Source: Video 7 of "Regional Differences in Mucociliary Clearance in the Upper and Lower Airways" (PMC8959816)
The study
The authors track fluorescent beads on the airway surface of freshly euthanised mice to measure MCC, the transport of mucus and particles by beating cilia, in the nasal cavity and trachea.

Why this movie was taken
It shows a Bpifb1 knockout mouse, a strain earlier reported to have about 3-fold more MUC5B mucin in lung lavage fluid; a wild-type control was filmed separately. The anaesthetised mouse inhaled aerosolised 200 nm fluorescent beads through the nose and was then euthanised. Bright spots are clumps of beads; single beads are too small to see. Images are greyscale. Two parts follow in sequence, as labelled: first the ventral wall, viewed through the closed, intact trachea; then the posterior membrane (dorsal wall, over the trachealis muscle), viewed through an opening cut in the ventral wall. Per the paper, the trachea was opened 10–12 min after the wall measurement. Preparations were usually kept at 37 °C. Scale bars 500 µm. No clock is printed, the frame interval is not given, and the head end is not labelled.

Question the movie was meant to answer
How, if at all, do beads move on the ventral wall and on the posterior membrane of a trachea lacking Bpifb1?

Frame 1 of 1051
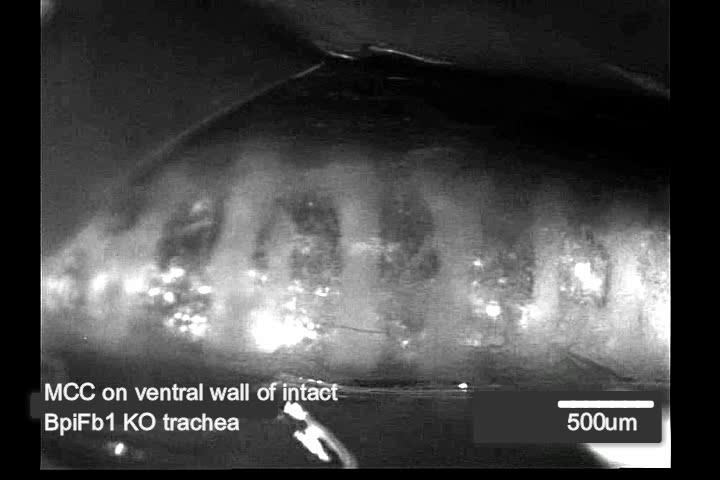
This is the trachea of a just-killed Bpifb1 knockout mouse, a living epithelial tube held open by C-shaped cartilage rings, seen here through its intact ventral wall. The rings form the pale cross-bands, and the thinner tissue between them forms the darker windows. In mouse trachea generally, ciliated cells are interspersed with secretory cells, many of them club cells, which release mucins such as MUC5B. Cilia beat in a thin watery layer and push overlying mucus and trapped particles toward the larynx. They draw on their own ATP, so they can keep beating for a while after the heart stops.

BPIFB1 is a secreted airway protein. Its loss was earlier linked to about three-fold more MUC5B in lavage, so the test is whether the altered mucus still moves, moves more slowly or sticks.

The inhaled beads have reached the trachea and gathered unevenly: discrete clumps cluster in several inter-ring windows, and one large glare-like patch is probably a dense deposit. Clumping suggests beads held together by mucus, though beads can also aggregate by themselves. Few beads appear over the rings, but cartilage scatters light and may hide them. One frame cannot show whether any clump is being carried or is stuck.

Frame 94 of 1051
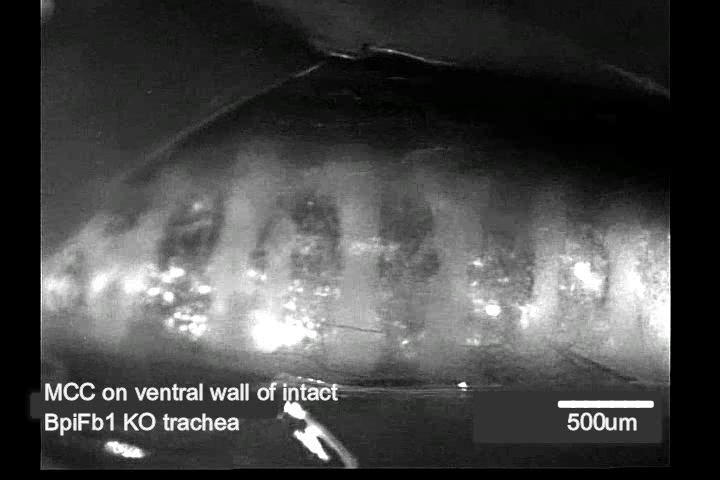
The ventral wall shows no clear net clearance over this interval. The larger bead clumps keep their places relative to the cartilage rings and to each other to within a few micrometres, including the cluster in one inter-ring window and the large deposits in the others. A few faint specks near the largest deposit fade in place. One small, elongated clump in a window farther along changes more: its trailing end fades while its leading end, about 35 µm along the airway, brightens. Nothing is seen crossing between the two, so this may be a short local creep or beads coming into view, and it is not a stream.

Stationary clumps do not mean the cilia have stopped, because the cilia are not resolved here. Beating cilia could fail to move beads held in mucus that clings to the epithelium, and extra MUC5B could plausibly contribute. Alternatively, this stretch may have few or weakly beating cilia, or the clumps may have settled where the cilia cannot grip them. Some fixed bright patches could also be reflections from the moist outer wall. Without a frame interval, slow transport cannot be excluded, and stasis cannot yet be attributed to Bpifb1 loss.

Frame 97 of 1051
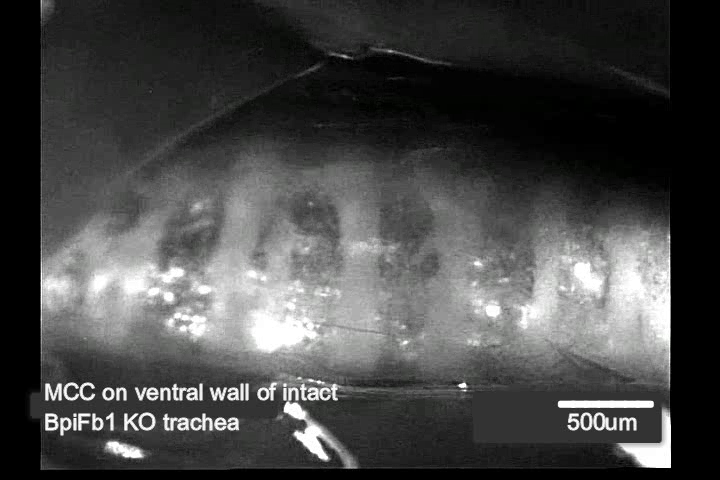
The ventral wall shows no visible change: the bead clumps keep their places relative to the cartilage rings and to one another, and none advances along the airway. The interval is only three frames, so it adds little to the earlier evidence. The bright area at the edge of the field lies outside the trachea and was already there in the first frame, so it is not beads or mucus arriving and says nothing about clearance.

So far the visible clumps on this stretch of knockout ventral wall show no net transport. That describes the clumps only. Single beads and thin mucus moving between them would be invisible, and cilia may still be beating beneath. The posterior membrane can show whether the stasis is regional, though opening the trachea and the extra time after death could themselves alter surface liquid and ciliary beating.

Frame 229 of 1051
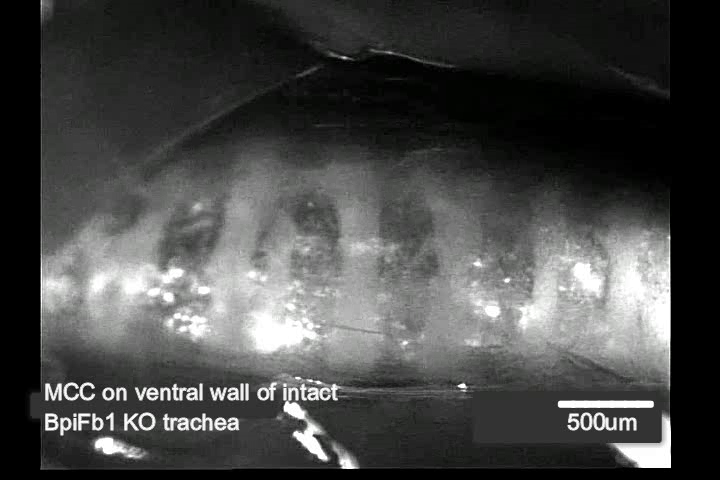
The ventral wall still shows no net clearance of its large bead clumps. The grouped clumps in one inter-ring window and the largest deposit near the next ring keep their arrangement against the cartilage throughout this longer interval, which strengthens the evidence that this material is held in place.

The fainter material is less constant. Several small specks beside the largest deposit fade steadily where they are. The small elongated clump in a window farther along finishes changing: its trailing end disappears and its leading end becomes a compact bright spot, which then stays put. Its bright centre has therefore moved about 30 µm along the airway since the start and gone no farther, more like a short slip of one aggregate, or beads coming into view, than carriage by a stream. Cilia could be rocking or moving thin mucus around the anchored clumps, but that is a guess. Adherent, MUC5B-rich mucus would fit the stasis, as would weak ciliary drive on this wall.

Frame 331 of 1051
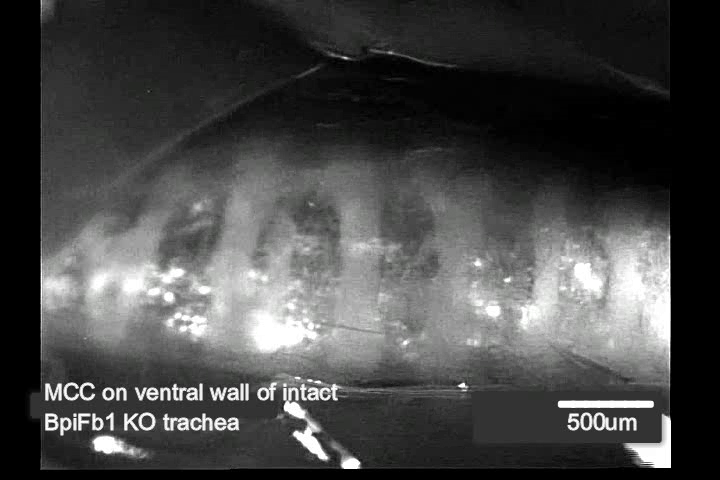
The knockout ventral wall is still not clearing its visible bead clumps. The cluster beside the first clear ring, the largest deposit and the clumps two to four rings farther along all keep their positions against the cartilage. A shift of even a tenth of the scale bar, about 50 µm, would show, and none occurs. Small specks around them only flicker, with no drift in a shared direction.

The hold extends over several inter-ring windows, which argues against one local snag. Mucus anchored to the epithelium at many points would explain it, as would weak ciliary drive along this whole wall; altered, MUC5B-rich mucus is a plausible but untested contributor. The movie cannot separate these, because neither cilia nor mucus is resolved. Whether the stasis comes from Bpifb1 loss or is usual for this wall after death depends on the wild-type control.

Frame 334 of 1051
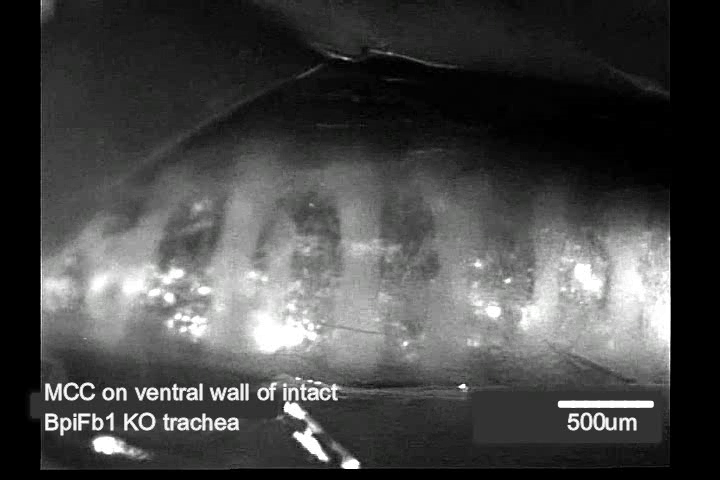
The knockout ventral wall shows no new behaviour over these three frames. The bead clumps in each inter-ring window stay in place against the cartilage and one another, and the small specks among them show no shared drift. So brief an interval adds almost nothing to the evidence for stasis, and it does not help separate anchored mucus from weak ciliary drive.

The only abrupt change is not mucus movement: the whole trachea, rings and beads together, jumps about 10 µm across its own axis as the bright area outside it vanishes. The preparation or camera was probably nudged, or the footage was cut here, so only movement relative to the rings counts as clearance. A replayed loop is unlikely, because the faint specks beside the largest deposit have faded steadily from the start without resetting.

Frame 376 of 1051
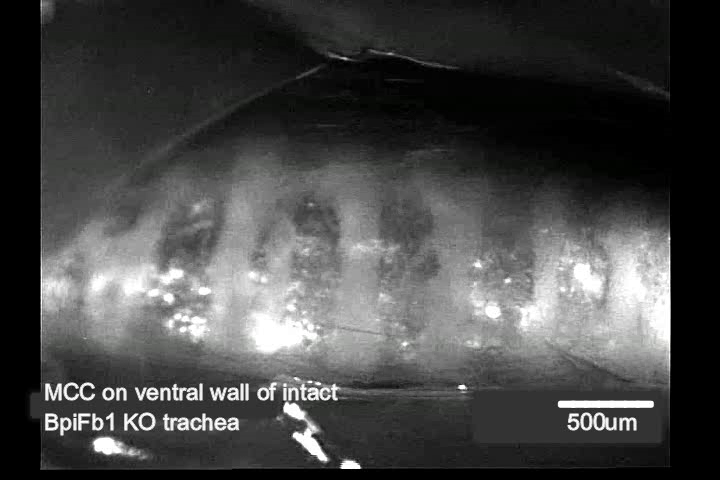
The knockout ventral wall still shows no clearance of its visible bead clumps. The cluster between the first clear rings, the largest deposit and the clumps farther along all keep their spacing against the cartilage. The fine specks around the largest deposit and in the next windows brighten or fade slightly, but none makes a path along the airway, so this is no more than flicker or a small focus change.

The rings also keep their positions and spacing, so the wall is not visibly shortening or shifting in a way that could disguise bead movement. With breathing stopped, airflow no longer pushes on the mucus, leaving cilia as the main expected driver. Either their force is too weak here or it is not reaching these clumps, probably because mucus holds them to the surface. This interval supports neither explanation over the other.

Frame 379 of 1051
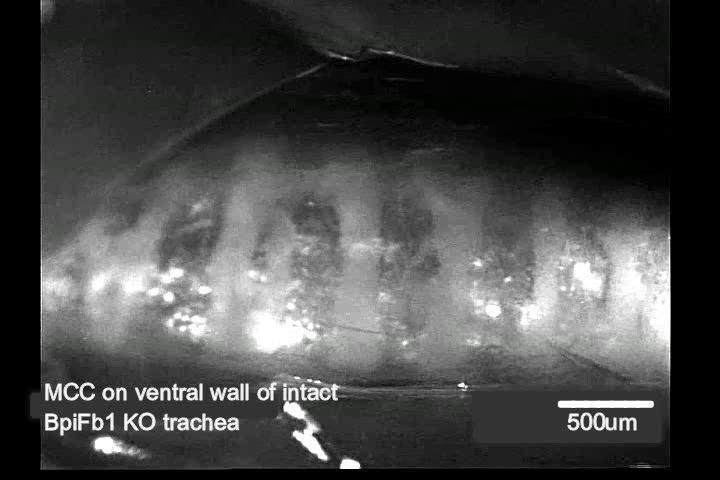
The knockout ventral wall shows no detectable clearance in these three frames. The grouped clumps, the largest deposit and the clumps farther along keep their positions against the cartilage rings. The fine specks beside the largest deposit and in the neighbouring windows change only slightly in sharpness and brightness, with no shared direction, so they give no sign of a thin mucus layer sliding past the held clumps.

This interval is too short to reveal slow transport, and it adds little to the longer stretches already watched. Those still fit clumps tethered by adherent mucus, or cilia that drive this wall too weakly to move them. Fast, continuous carriage of the visible clumps remains unsupported, but what the cilia are doing, and whether Bpifb1 loss is responsible, stays unresolved.

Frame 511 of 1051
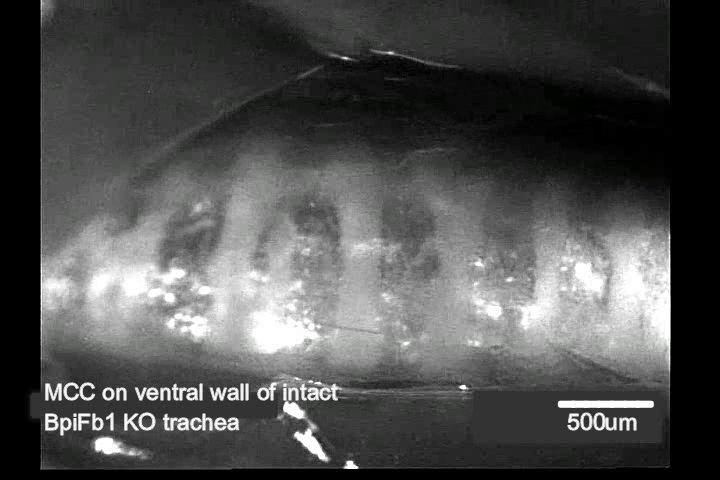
The knockout ventral wall still carries none of its large bead clumps along the airway. The grouped clumps beside the first clear ring and the largest deposit keep their positions against the cartilage throughout, to within about 5 µm, so this material is being held rather than moving in occasional bursts that would leave it displaced.

Late in the interval, several features change together: a clump at the edge of the first group and the small pair next to the largest deposit lose contrast, while a compact clump farther along looks broader and less round. None shifts along the airway. The whole field brightens by about 8% over the same few frames, so a change of illumination or exposure explains most of this better than mucus flow, although small local rearrangement is possible. A few faint specks follow their own slower course, with a patch in the middle window brightening over hundreds of frames without leaving a path.

Adherent mucus and weak ciliary drive both remain possible.

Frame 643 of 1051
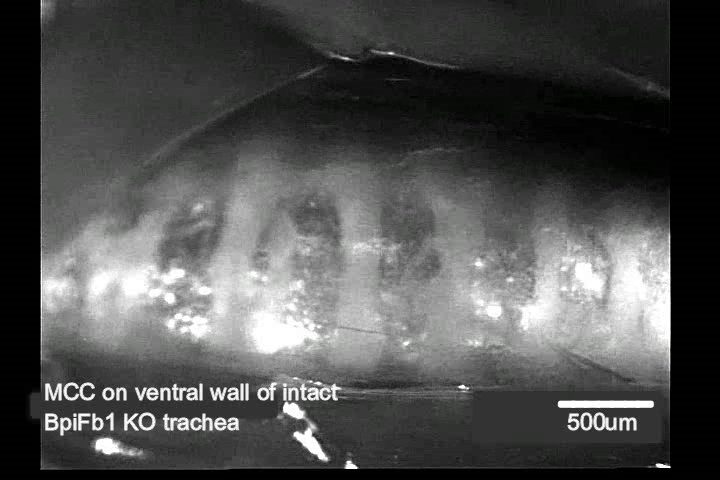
The knockout ventral wall continues to hold its large bead clumps. The grouped clumps beside the first clear ring, the largest deposit and the clumps farther along keep their spacing against the cartilage throughout, with no lasting drift in either direction along the airway.

The compact clump that had looked broader and less round is now round again in the same place, while fine specks in the middle window weaken without leaving a path. That reversal makes a focus or lighting change more likely than the local rearrangement I allowed for last time.

The clumps are probably resting in mucus that clings to the epithelium, or lying where ciliary force is too weak to shift them. More frames of the same stasis cannot separate these explanations or rule out movement of unseen single beads. The posterior membrane, still to come, will test whether this knockout trachea can carry beads anywhere.

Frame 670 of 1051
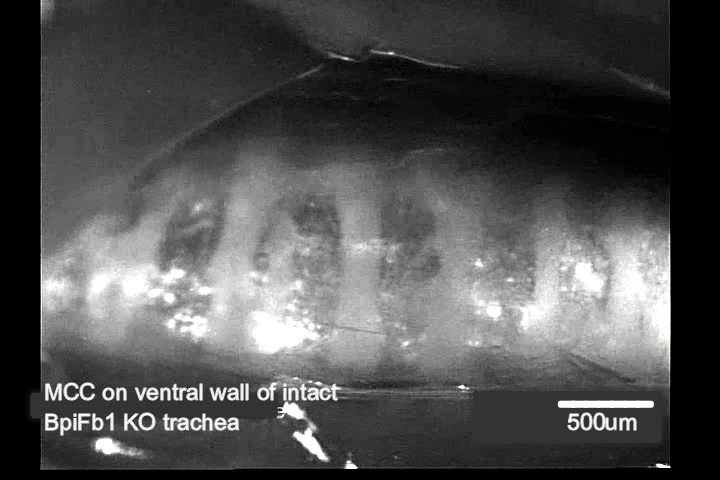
The knockout ventral wall still shows no visible clearance. The clumps beside the first clear ring, the largest deposit and its satellite specks, and the clumps farther along all keep their places against the cartilage. The fine specks in the middle window only vary in brightness from moment to moment and trace no path, so there is still no sign of a thin mucus layer carrying small aggregates past the held ones.

This short interval adds little to the case for stasis and does not separate clinging mucus from weak ciliary drive. A tiny mark that appears at the end lies outside the airway, beside the caption, and is probably an overlay rather than beads. For this wall, the finding remains that the visible clumps are not transported while filmed; the cilia and any single beads remain unseen.

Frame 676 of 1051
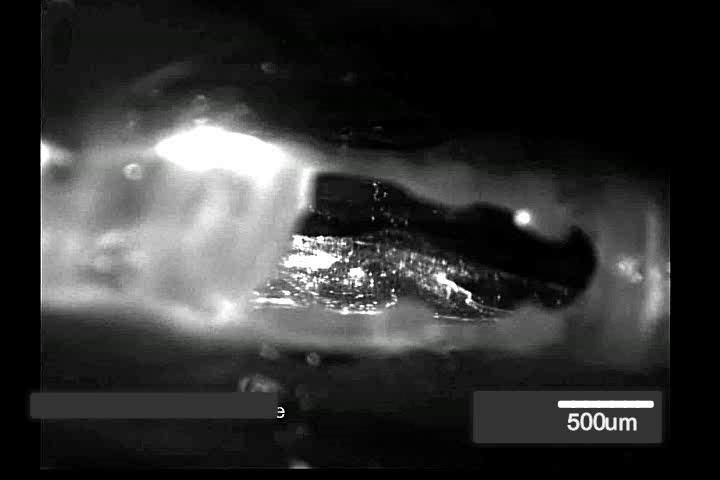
The trachea has now been opened, and the view passes through the cut ventral wall to the posterior membrane, the soft dorsal strip where the trachealis muscle bridges the open ends of the cartilage rings. The scene switches in a single frame, across the 10–12 minutes the paper gives for opening it, and the ventral clumps held their places to the end.

The beads here lie as many fine specks and small clumps, packed along one side of the exposed surface, with a short branching streak among them. The streak could be beads strung in a mucus strand, or beads or fluid gathered in a fold. The other side is mostly dark, either sparsely loaded or poorly lit.

More beads do not mean better transport: cilia may be gathering them here, or mucus may be trapping them. Seeing them without overlying tissue also makes them sharper, so the two walls' loads cannot be compared directly. One frame cannot show movement, and cutting may have disturbed the mucus.

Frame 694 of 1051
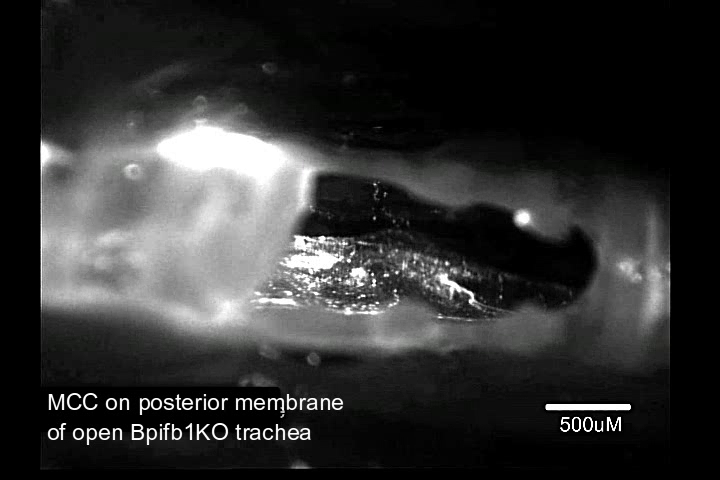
The posterior membrane is already carrying beads, slowly, in this first stretch. The branching streak, the fine specks around it and the bead cluster behind it all advance together along the airway, away from the uncut ventral wall, by roughly 13–20 µm. The large deposit beside that wall moves the same way by about 12 µm. The cut edge and the uppermost specks on the dark side do not move, so this is transport over the tissue and not stage drift. Such a small shift is easy to miss by eye.

The streak keeps its branched shape as it goes, and specks keep their places around it, so the beads are probably embedded in one cohesive mucus layer rather than floating separately. Beating cilia beneath that layer are the likeliest motor, although drainage of surface liquid after the cut could push material the same way over so short a time.

The scale bar is redrawn shorter when the caption appears, although the tissue keeps its size, so distances here are uncertain by roughly a tenth.

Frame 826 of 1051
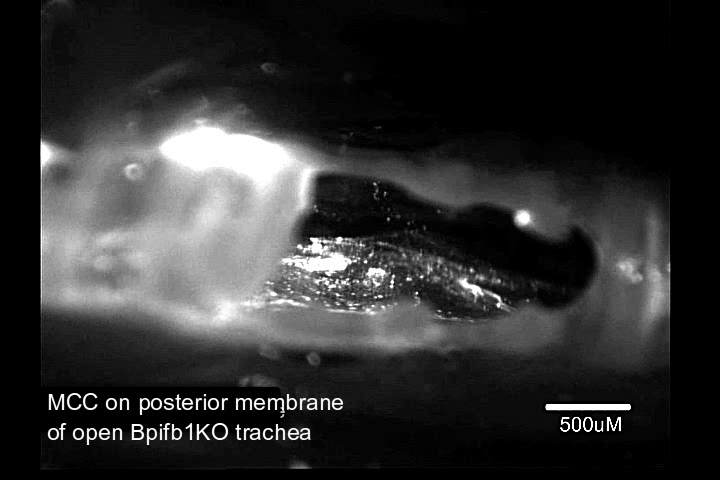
The posterior membrane keeps carrying bead-laden mucus along the airway as a slow, loosely connected sheet, steadily and without a pause. The bead cluster advances about 105 µm away from the uncut ventral wall, the large deposit nearest that wall about 90 µm, and the branching streak about 130–160 µm. Stage drift is excluded, since the cut edge and the uppermost specks on the dark side stay put.

The sheet speeds up as it goes, from about 0.7 µm per frame beside the uncut wall to about 1.5 µm per frame near the far end of the opening. The streak's leading end moves farther than its trailing end, so the mucus ahead is not blocking it. The thin tail at its front passes toward the cut margin and becomes hard to see. Beating cilia pulling on cohesive mucus would explain the steady, shared direction. The gradient could mean stronger drive farther along, drag from mucus still attached beneath the uncut wall, or partly a tilt of the surface.

The sheet also has a soft border: specks on the dark side nearest to it creep along by up to about 90 µm, while those farther away do not move.

The ventral stasis therefore does not extend to this surface, though opening the trachea confounds the comparison. Whether this is toward the larynx is unknown.

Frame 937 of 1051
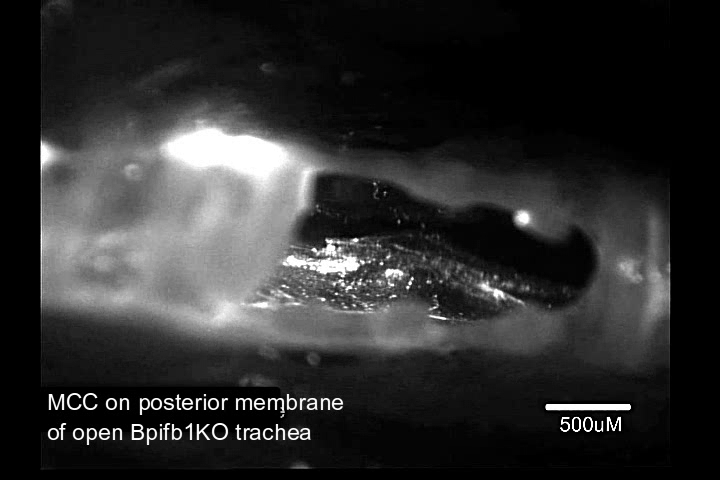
The posterior membrane keeps clearing bead-laden mucus in the same direction, gradually and without a visible pause. The bead cluster advances just under 100 µm and the streak about 135–150 µm in somewhat fewer frames than last time, so the pace is maintained or very slightly faster. The cut edge and the uppermost specks on the dark side stay put, again excluding stage drift, while specks nearer the sheet are still dragged along.

The streak's branches fold into a thinner, straighter line, probably as mucus aligns with the flow and is drawn out by faster movement ahead, though tilt or focus could contribute.

Fresh material is entering. The bead pattern inside the large deposit moves forward as a whole by about 75 µm, yet the space it leaves beside the uncut wall stays filled, so more beads are probably arriving from beneath that wall; some stretching is also possible. A new bead strand also emerges along the lower cut margin, partway along the opening. Its rear stays at the overhanging tissue while its front lengthens to about 120 µm, as expected if mucus is sliding out from underneath. Sustained, directional movement with new supply favours ciliary drive over a brief disturbance from cutting, although slow fluid drainage remains possible.

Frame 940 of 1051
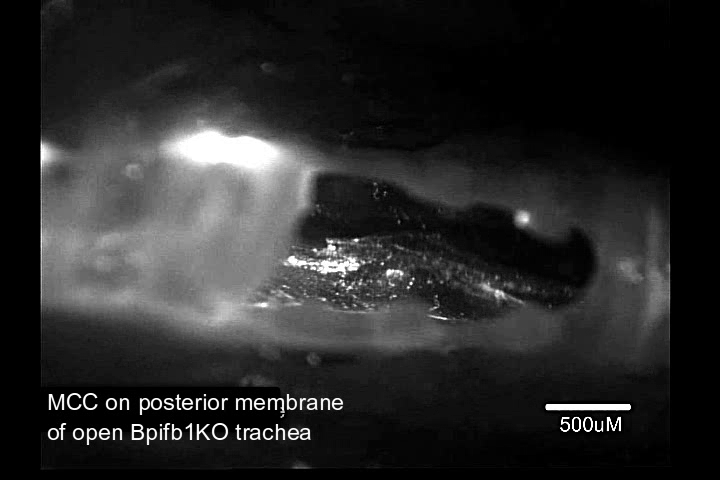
The posterior membrane shows no detectable new transport over these three frames. The streak, the cluster behind it and the large deposit beside the uncut wall keep their places. That is no evidence of a stop: at the pace of the previous interval, the mucus sheet would advance only about 3–4 µm here, too little to see.

The airway as a whole looks dimmer, with the uncut ventral wall, the tissue around the opening and the bead deposits all fading almost together. A drop in illumination or exposure explains this better than beads leaving or mucus thinning, because the fixed tissue fades too and the bead pattern is unchanged. The apparent slight shrinkage of the large deposit should therefore not be read as clearance. Slow ciliary carriage of cohesive mucus remains the best explanation for the earlier movement, neither strengthened nor weakened here.

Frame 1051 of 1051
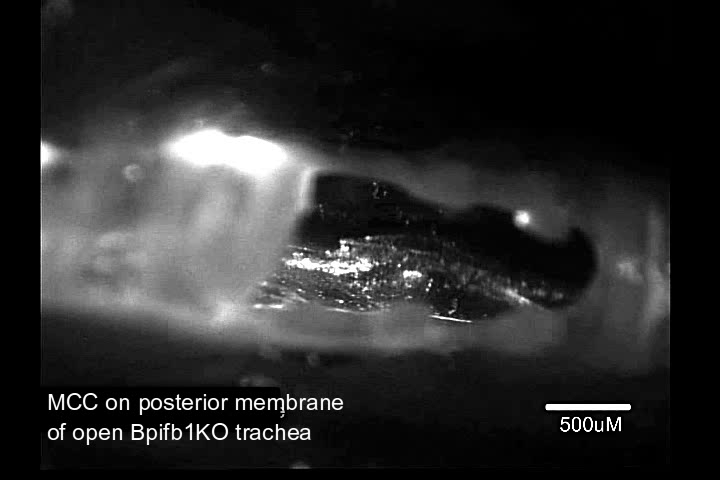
The posterior membrane is still clearing bead-laden mucus to the end of the movie, in the same direction and at a nearly steady pace. The bead cluster behind the streak, and smaller clumps beside it, advance about 105 µm, much as in the earlier stretch of equal length. The cut edge and the uppermost specks on the dark side stay put, while specks bordering the sheet still creep with it. Sustained ciliary drive on cohesive mucus remains the best explanation, though drainage is not excluded.

The sheet still moves unevenly, slower beside the uncut wall and faster toward the far end of the opening. The bead pattern of the large deposit moves forward about 70 µm and its front about 85 µm, while beads keep filling in behind it, consistent with fresh supply plus a little stretching. The strand along the lower cut margin lengthens by about 140 µm from a fixed rear, which matches the speed of the mucus around it and suggests that it is being carried out from under the overhanging tissue. The bulk of the streak advances about 155 µm; its front advances less and fades as it nears the far cut margin, so it may meet resistance there or pass into a fold or under the edge.

This knockout trachea can therefore transport mucus dorsally while visible ventral clumps stayed still. Opening and timing confound that contrast, and attributing it to Bpifb1 loss requires the wild-type control.

